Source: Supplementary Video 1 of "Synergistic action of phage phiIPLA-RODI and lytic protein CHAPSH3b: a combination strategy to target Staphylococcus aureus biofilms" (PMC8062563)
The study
The authors grow biofilms of the bacterium Staphylococcus aureus and treat them with a bacteriophage (phiIPLA-RODI), with a phage-derived lytic protein (CHAPSH3b), or with both, and test what each treatment does to the biofilm. CHAPSH3b is a chimeric enzyme: a peptidoglycan-degrading domain joined to a cell-wall-binding domain from lysostaphin.

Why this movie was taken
It follows one biofilm continuously under the protein alone, beside a companion movie with protein plus phage. A 24-hour-old biofilm of S. aureus strain V329 was washed, then given CHAPSH3b (8 µM) in growth medium (TSB), with no phage, and kept at 37 °C on an inverted microscope. The picture is a single greyscale view; no stain or fluorescent marker is mentioned for the time-lapse. Images were taken every 15 min for about 24 h. The clock at top right runs from 00:00:00.000 to 1:00:00:00.000 (one day). Scale bar 25 µm, bottom right.

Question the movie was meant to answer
Does the bacterial coverage of the surface change during a day with the lytic protein alone, and if so, when and how?

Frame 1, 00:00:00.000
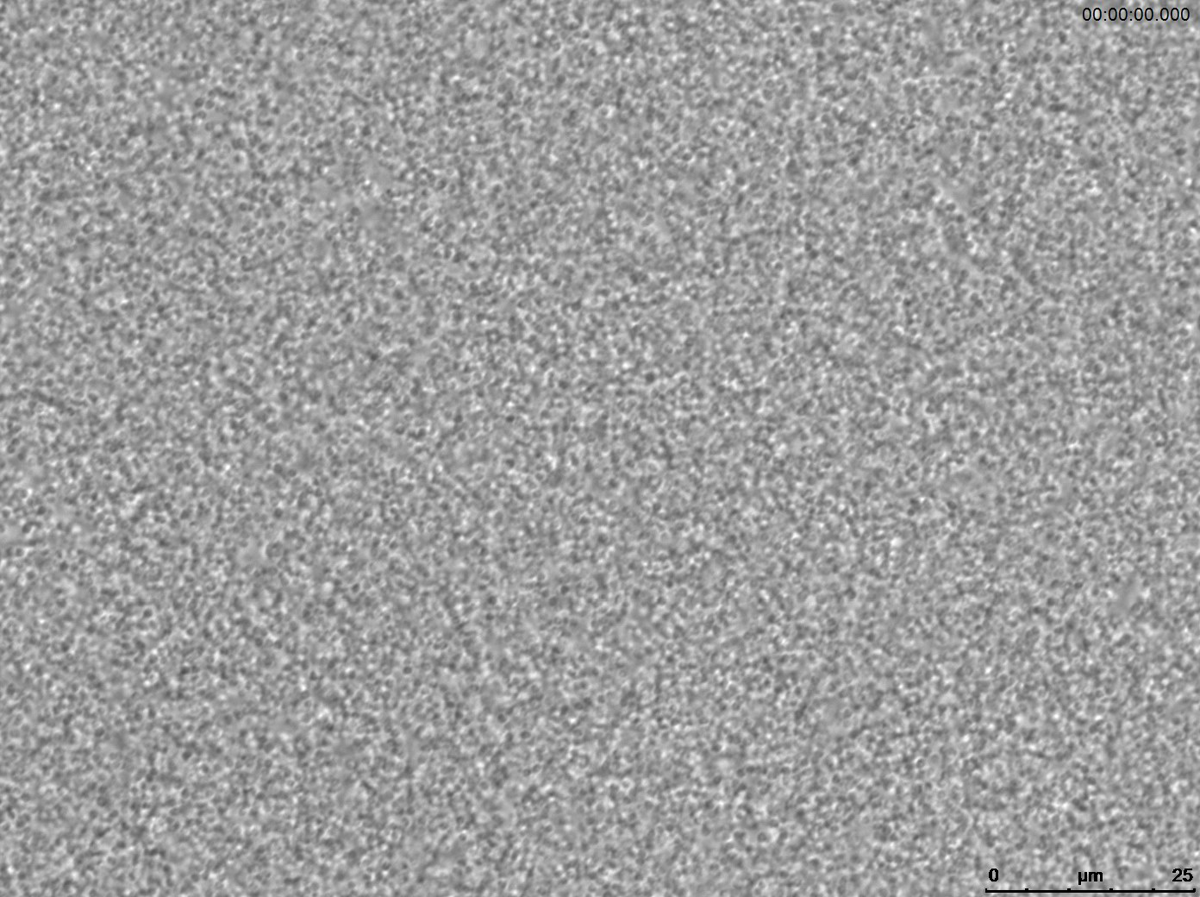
The system is a day-old *Staphylococcus aureus* biofilm: non-motile cocci, each roughly 1 µm across, held to the surface and to each other by an extracellular matrix. From other work, strain V329 is a strong biofilm former that relies largely on the surface protein Bap, which assembles into a protein scaffold between cells. Each coccus resists high turgor with a thick peptidoglycan wall cross-linked by pentaglycine bridges. CHAPSH3b attacks that wall from outside: its lysostaphin-derived SH3b domain docks on the wall and its CHAP domain cuts peptidoglycan, so a sufficiently weakened cell should burst. The enzyme needs no host metabolism, so even slow-growing biofilm cells are potential targets, but unlike a phage it cannot multiply. Fresh TSB also feeds any survivors, so the movie sets killing against regrowth.

At clock zero the biofilm still covers essentially the whole surface. Cocci pack the field as a near-continuous carpet of small round bodies, with only small, smooth patches between them that may be gaps, matrix or cells out of focus. No widespread lysis or detachment is evident. Without a stain, contrast comes from the cells' refractility, so this frame reports coverage, not viability; some walls may already be under attack.

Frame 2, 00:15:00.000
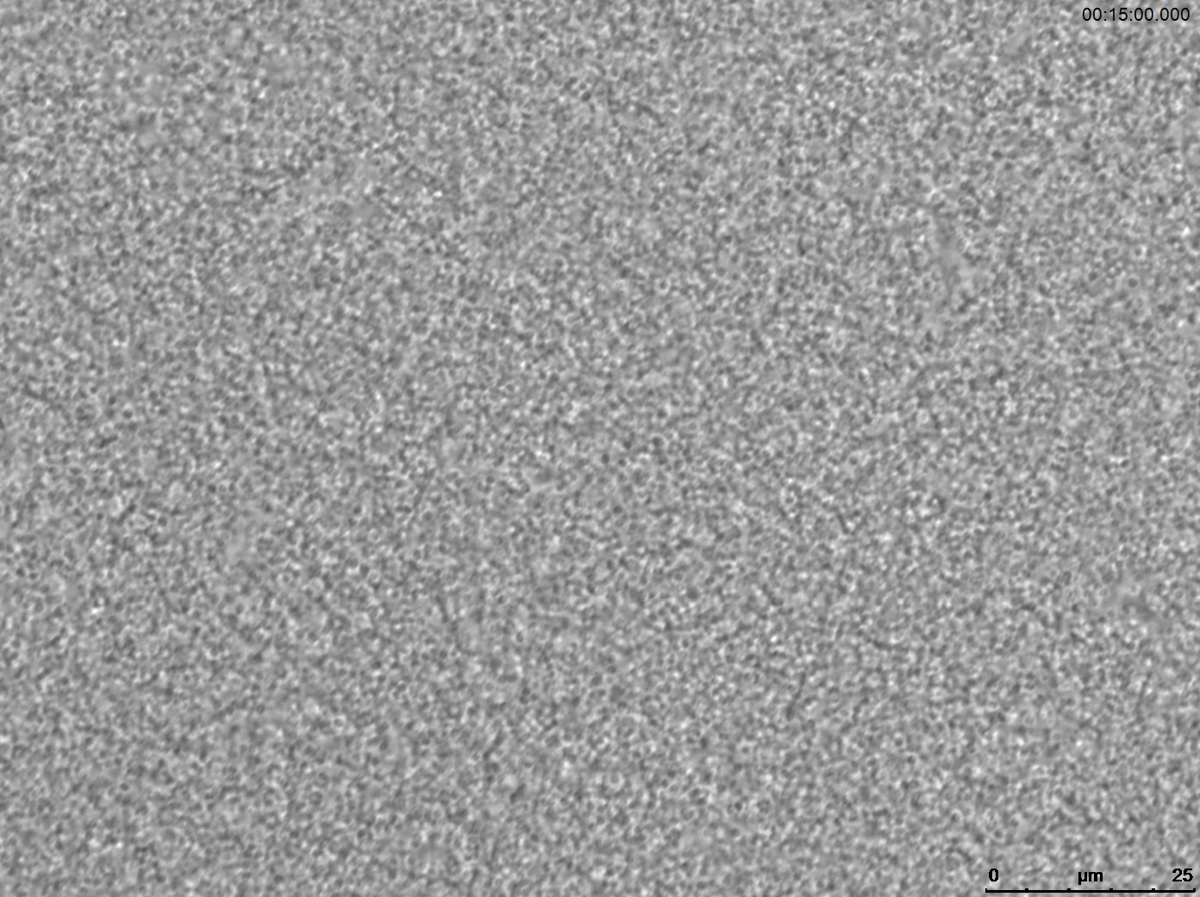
The biofilm still holds together after the first 15 minutes with CHAPSH3b: cocci continue to cover essentially the whole surface, with no spreading clearing and no sheet of cells lifting away. The whole film has moved about 1.3 µm in one direction, by the same amount everywhere, so most likely the stage settled rather than the film sliding. Once that is allowed for, about half of the fine cell pattern still matches the start. The rest could be cocci shifting, loosening or lysing, or the focus settling with the stage, so I would not count it as killing.

Intact coverage does not mean the enzyme is idle. In free-floating *S. aureus*, CHAPSH3b far more dilute than here cut viable counts by 4.5 logs within 2 minutes (PMC6989612). In the film the protein must probably first penetrate the matrix and is soaked up by the many walls it binds. Each wall also has to lose enough cross-links before turgor can rupture the cell, and dead cells may stay held in the matrix.

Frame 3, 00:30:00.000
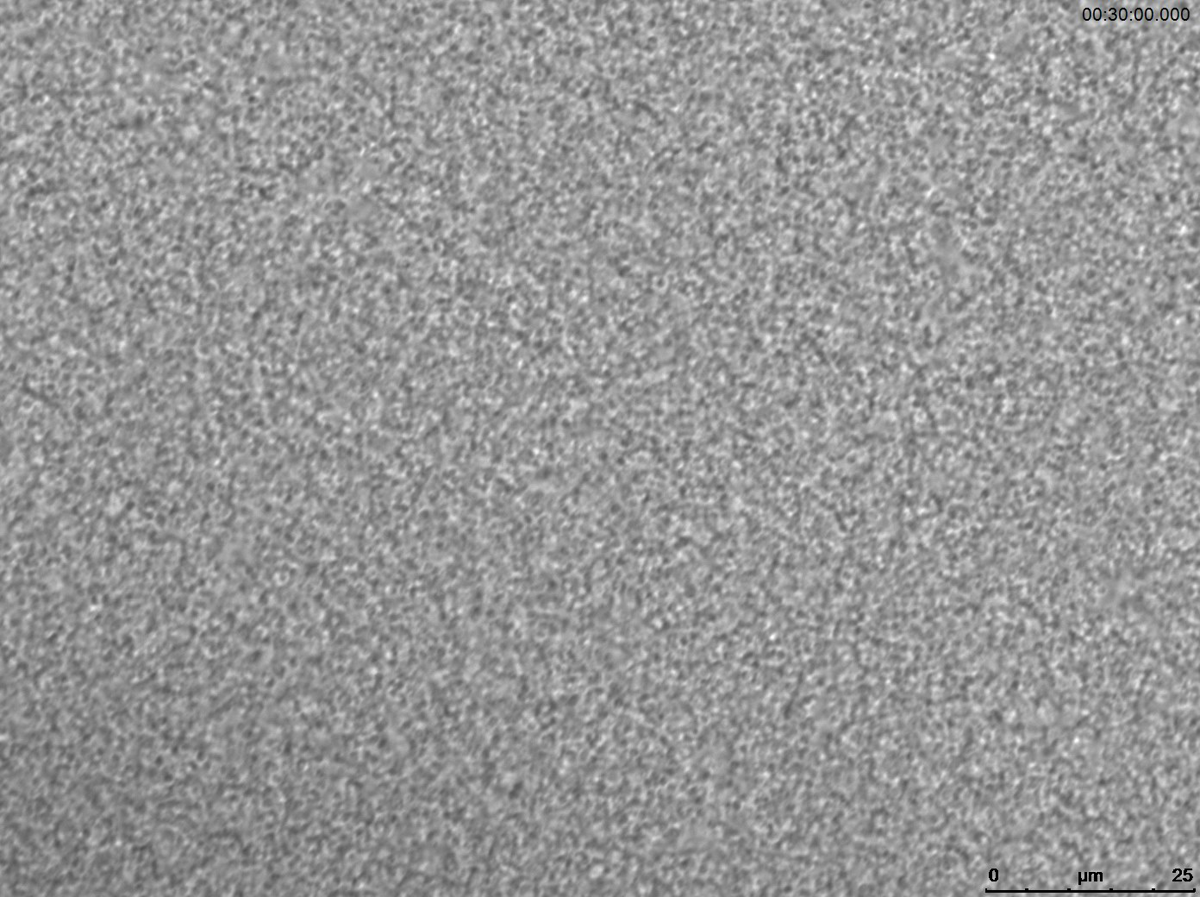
The biofilm remains a continuous, anchored carpet half an hour into CHAPSH3b treatment, with no visible loss of coverage. A bright, refractile spot among the cocci and several smooth patches and dark seams stay in the same places as 15 minutes ago, so the matrix is still holding this layer together. The smooth patch that seemed to broaden earlier has not spread and is now less distinct, which weakens the idea that it was an early site of lysis.

Cell outlines look slightly softer in places. A ruptured coccus loses cytoplasm and therefore refractility, so early lysis could contribute, but a small drift in focus would explain it equally well. Nor is there clear growth to see: in a layer this crowded, a few divisions would be hard to detect. Wall cutting is probably under way, but it has not yet become removal of biomass.

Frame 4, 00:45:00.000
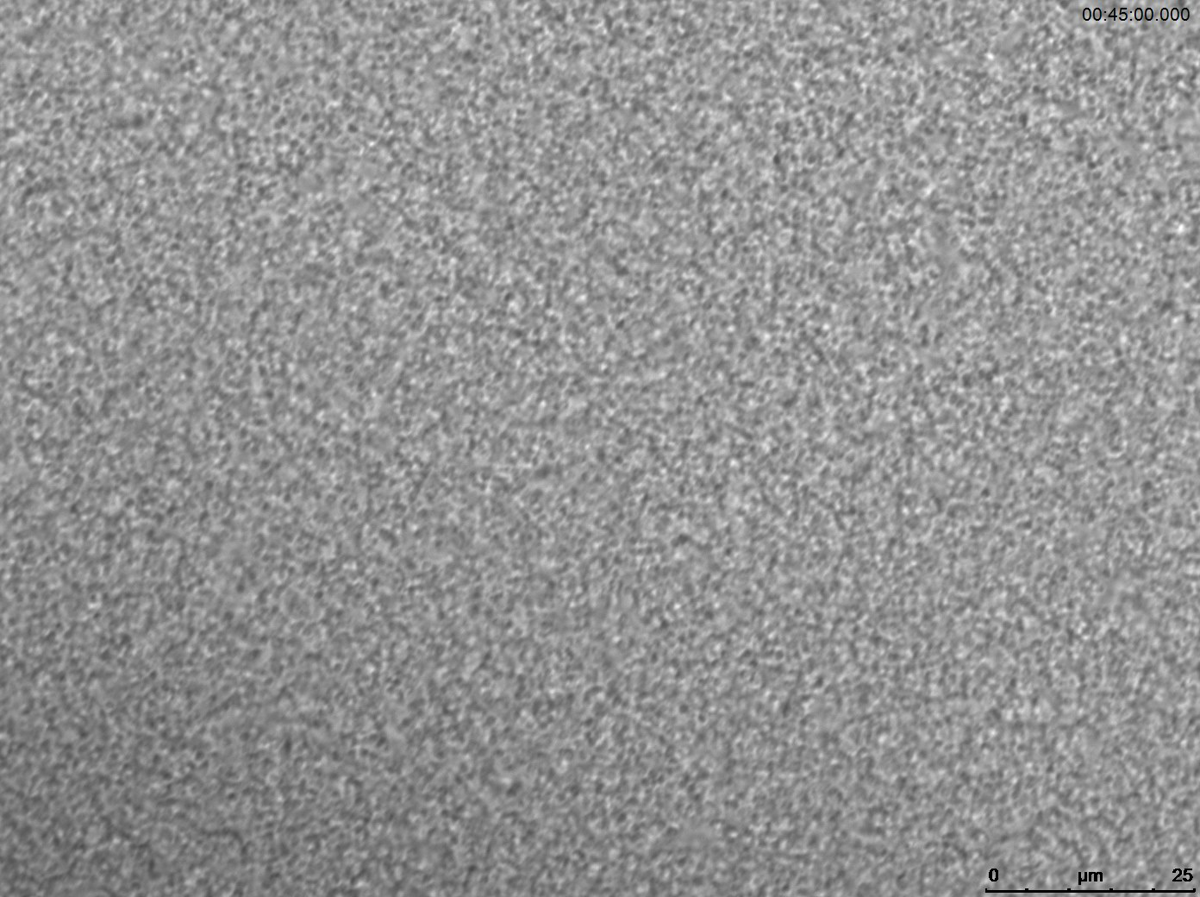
The biofilm still holds as a continuous sheet at 45 minutes, so CHAPSH3b has not yet visibly reduced coverage. The layer also keeps its fine structure: the bright spot, the smooth patches and most of the cell pattern around them match the view 15 minutes earlier once a tiny shared drift is allowed for. The matrix is therefore still holding cocci in register across the field, not only at a few anchored spots.

One smooth patch near the bright spot looks somewhat larger, and a few short, curved seams are clearer among the cells nearby. Cocci loosening or losing refractility as their walls are cut would fit, but division, or slightly different focus on a multilayered film, could look the same. No open gap has formed, so I would treat these as places to watch rather than as lysis. If killing has begun, dead cells and wall remnants are probably held in place by the matrix and by neighbours; an unstained view cannot separate that from a delay in killing.

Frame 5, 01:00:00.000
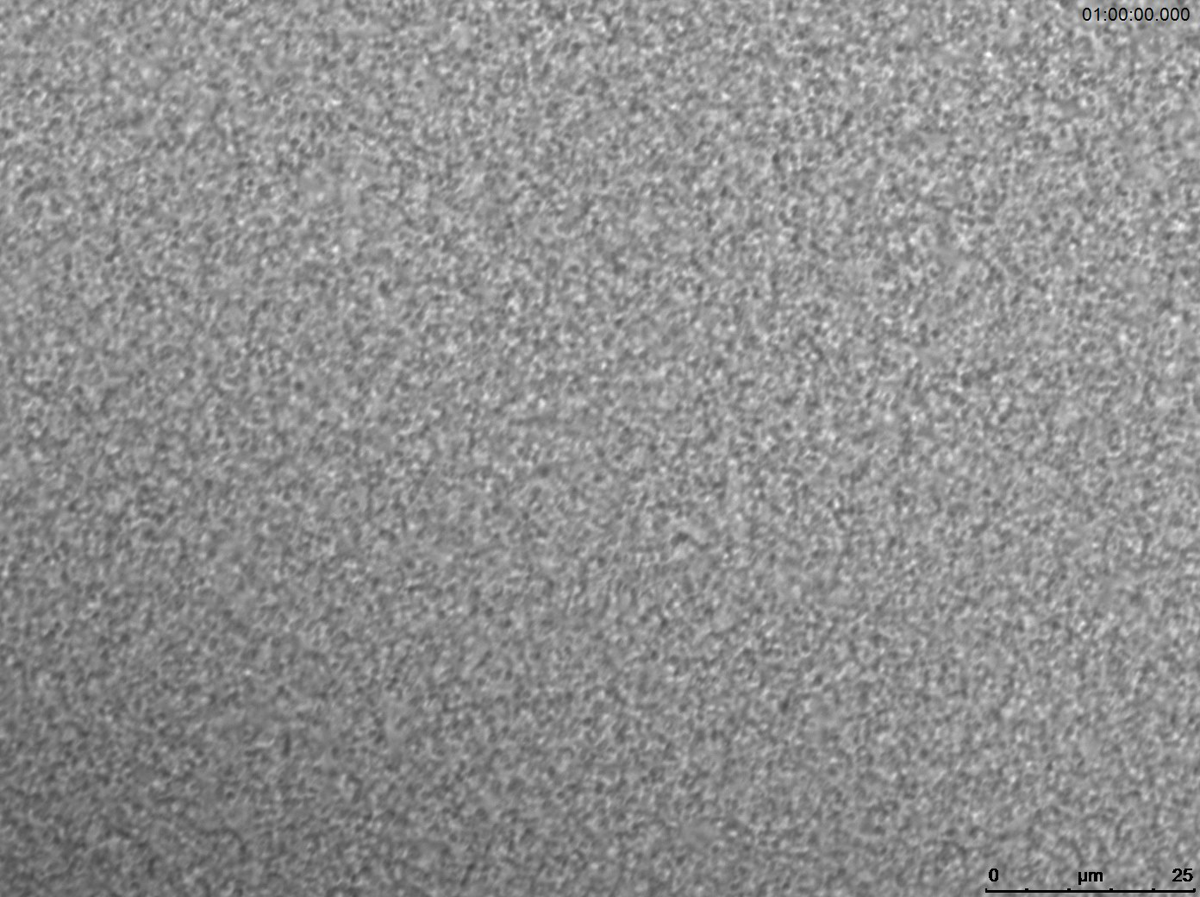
The biofilm reaches one hour in CHAPSH3b with its coverage intact: cocci still fill the surface, and no gap has opened and no sheet has lifted away. Most of the layer still repeats its cell pattern from 15 minutes before, so the matrix is anchoring nearly the whole field. Against the start, about half of the pattern remains, which means the arrangement turns over slowly rather than being reshuffled between images. Some curved seams seen at 45 minutes have faded instead of widening, so they do not look like early lysis fronts.

This slow turnover could come from cocci creeping as neighbours divide or weaken, from scattered lysis, or from gradual refocusing. The absence of bulk clearing argues against rapid, synchronous collapse of this layer, but not against wall damage. Some cocci are probably already weakened or dead yet held in place, while slow enzyme penetration may be sparing others.

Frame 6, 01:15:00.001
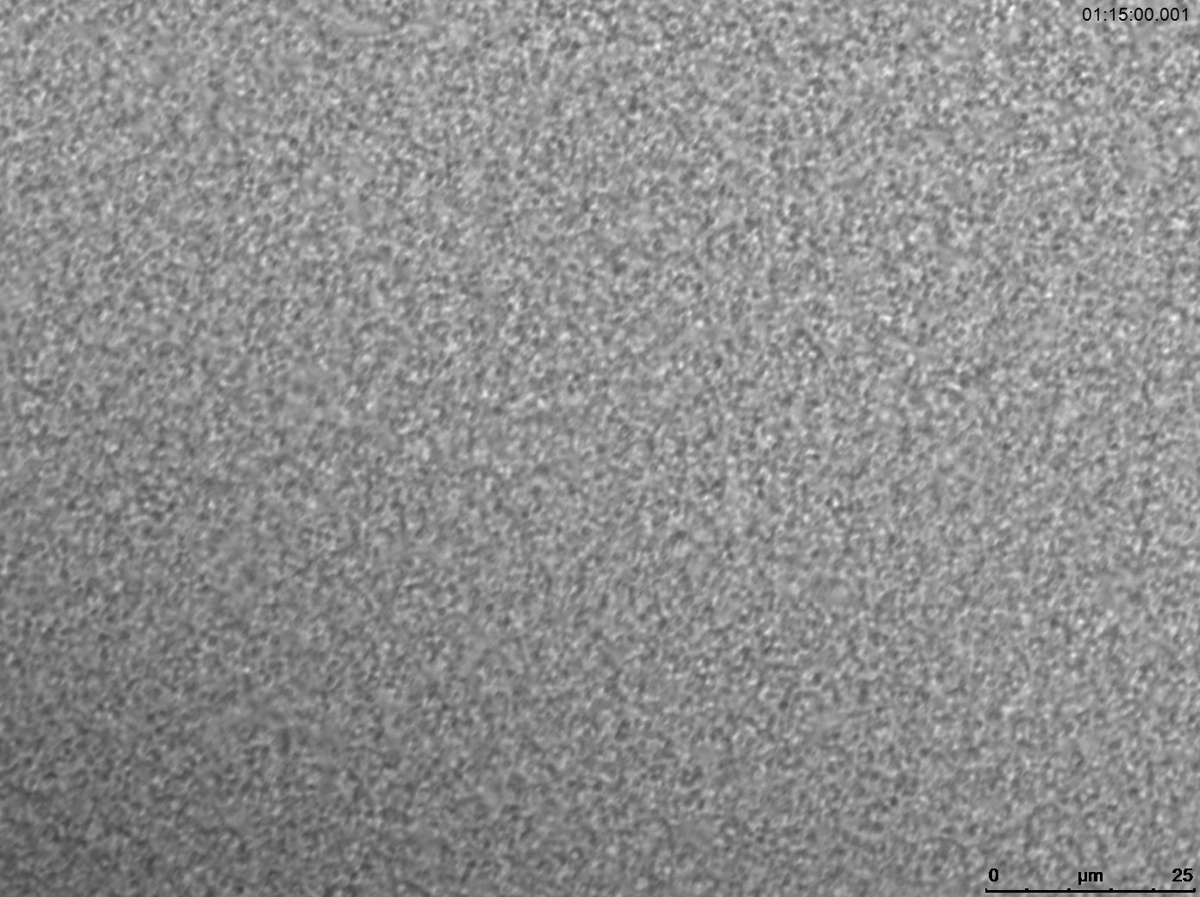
The biofilm still covers the whole surface after 75 minutes in CHAPSH3b, with no gap opening and no sheet of cells peeling away. Most of the layer keeps its cell pattern from 15 minutes ago, so it is still anchored as a whole. The curved seam near the centre of the field has softened into a small rounded smooth patch, a local change within an otherwise stable layer.

The cocci have, however, been losing contrast steadily since the start, by about 15% in total, with every image slightly softer than the one before. A coccus that leaks or bursts loses refractility, so spreading wall damage could be dimming the layer before any cell is removed. A slow focus drift would do the same, and the illumination also dims over this hour, so this is only a possible early sign. Removal of biomass has not visibly begun. Even if some cocci are already dying, the matrix, probably its protein scaffold, which a peptidoglycan-cutting enzyme would not directly digest, could keep their remains in place.

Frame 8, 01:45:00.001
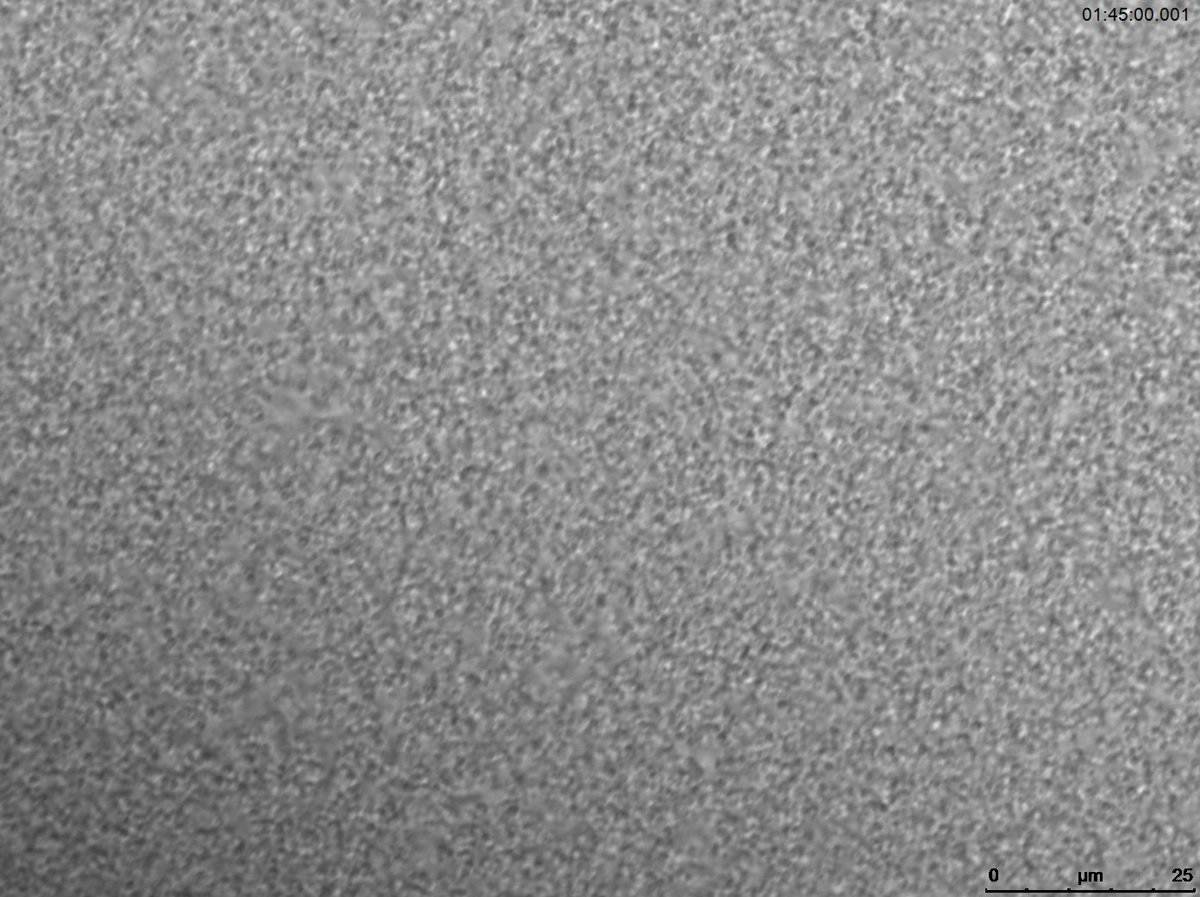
The biofilm now shows its first local changes that build in one direction: at two places in the layer, cocci lose their grainy outlines and give way to smooth, faintly streaked patches, each roughly 10 µm long. One patch was only a slight smoothing at 75 minutes, was recognisable at 90 and is distinct now; the second follows a similar but fainter course. Cocci close by stay crisp, so a focus drift across the whole field would not explain it.

CHAPSH3b may be bursting cocci here: cells that spill their cytoplasm lose refractility, and their remains, with matrix, could leave a smooth, stringy residue. Local lysis would fit thinner or more permeable spots where the enzyme arrives first, but that is a guess. A small piece of film buckling out of focus, or loose matrix drifting over it, could look similar. Elsewhere cocci still cover the surface, so any clearing is patchy, with no bulk collapse.

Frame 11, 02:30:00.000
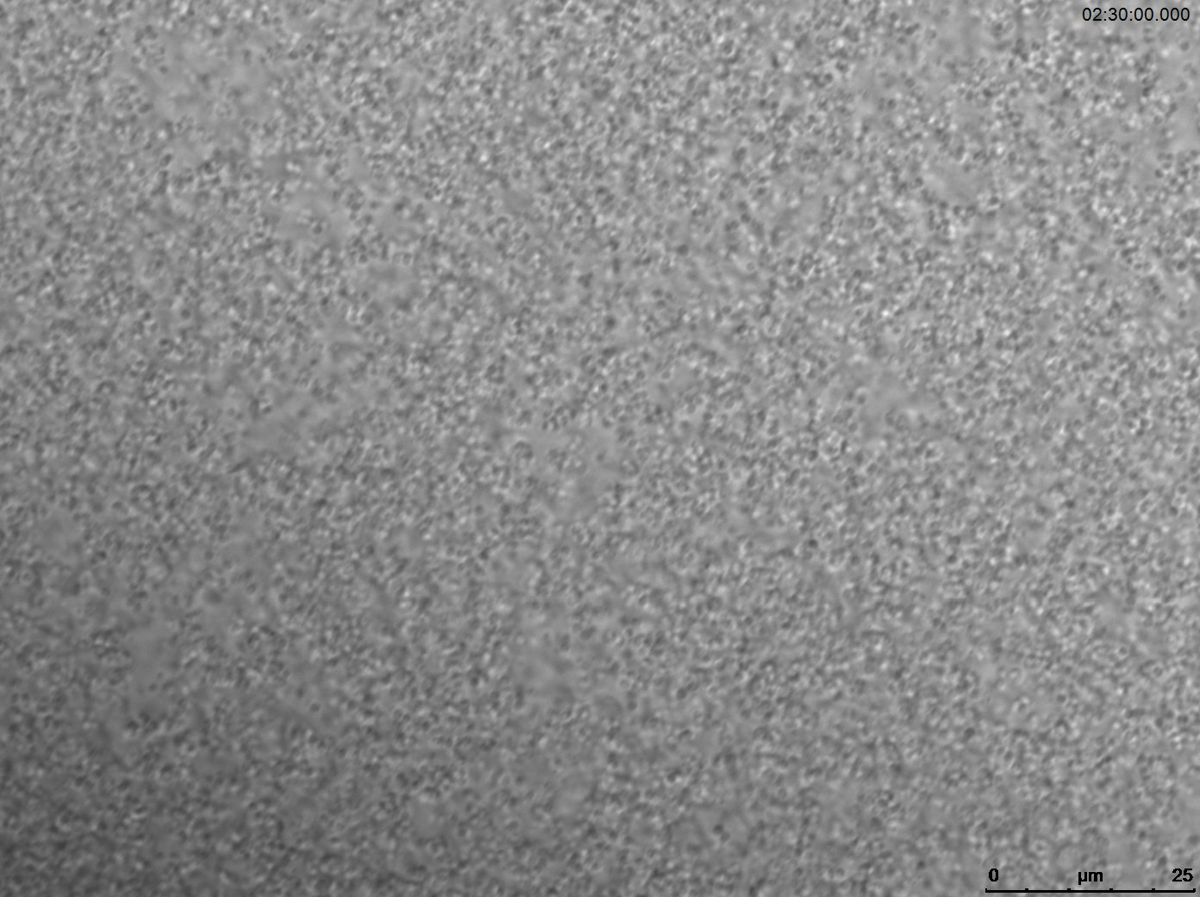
The biofilm is now losing its continuous cell cover at many separate places, the pattern expected if CHAPSH3b is killing or loosening cocci piecemeal. The change builds steadily: only a few smooth patches at 2 h, many by 2 h 15 min, and by 2 h 30 min several that have widened and sharpened, some around 10 µm across. Cocci bordering them stay crisp, and many now stand out as single rounded cells, as if the layer were thinning and less multilayered, although a small focus change may help.

The scattered onset suggests that each patch reaches its own threshold, probably where the film is thin or the enzyme penetrates well. Lysed cocci and cells released intact as their neighbours fail would look alike here, and the patches may still hold matrix and wall remnants. Most of the surface remains covered. Of the two earlier patches, the stronger persists without its streaks but the fainter has not held its place, so that one was weak evidence for lysis.

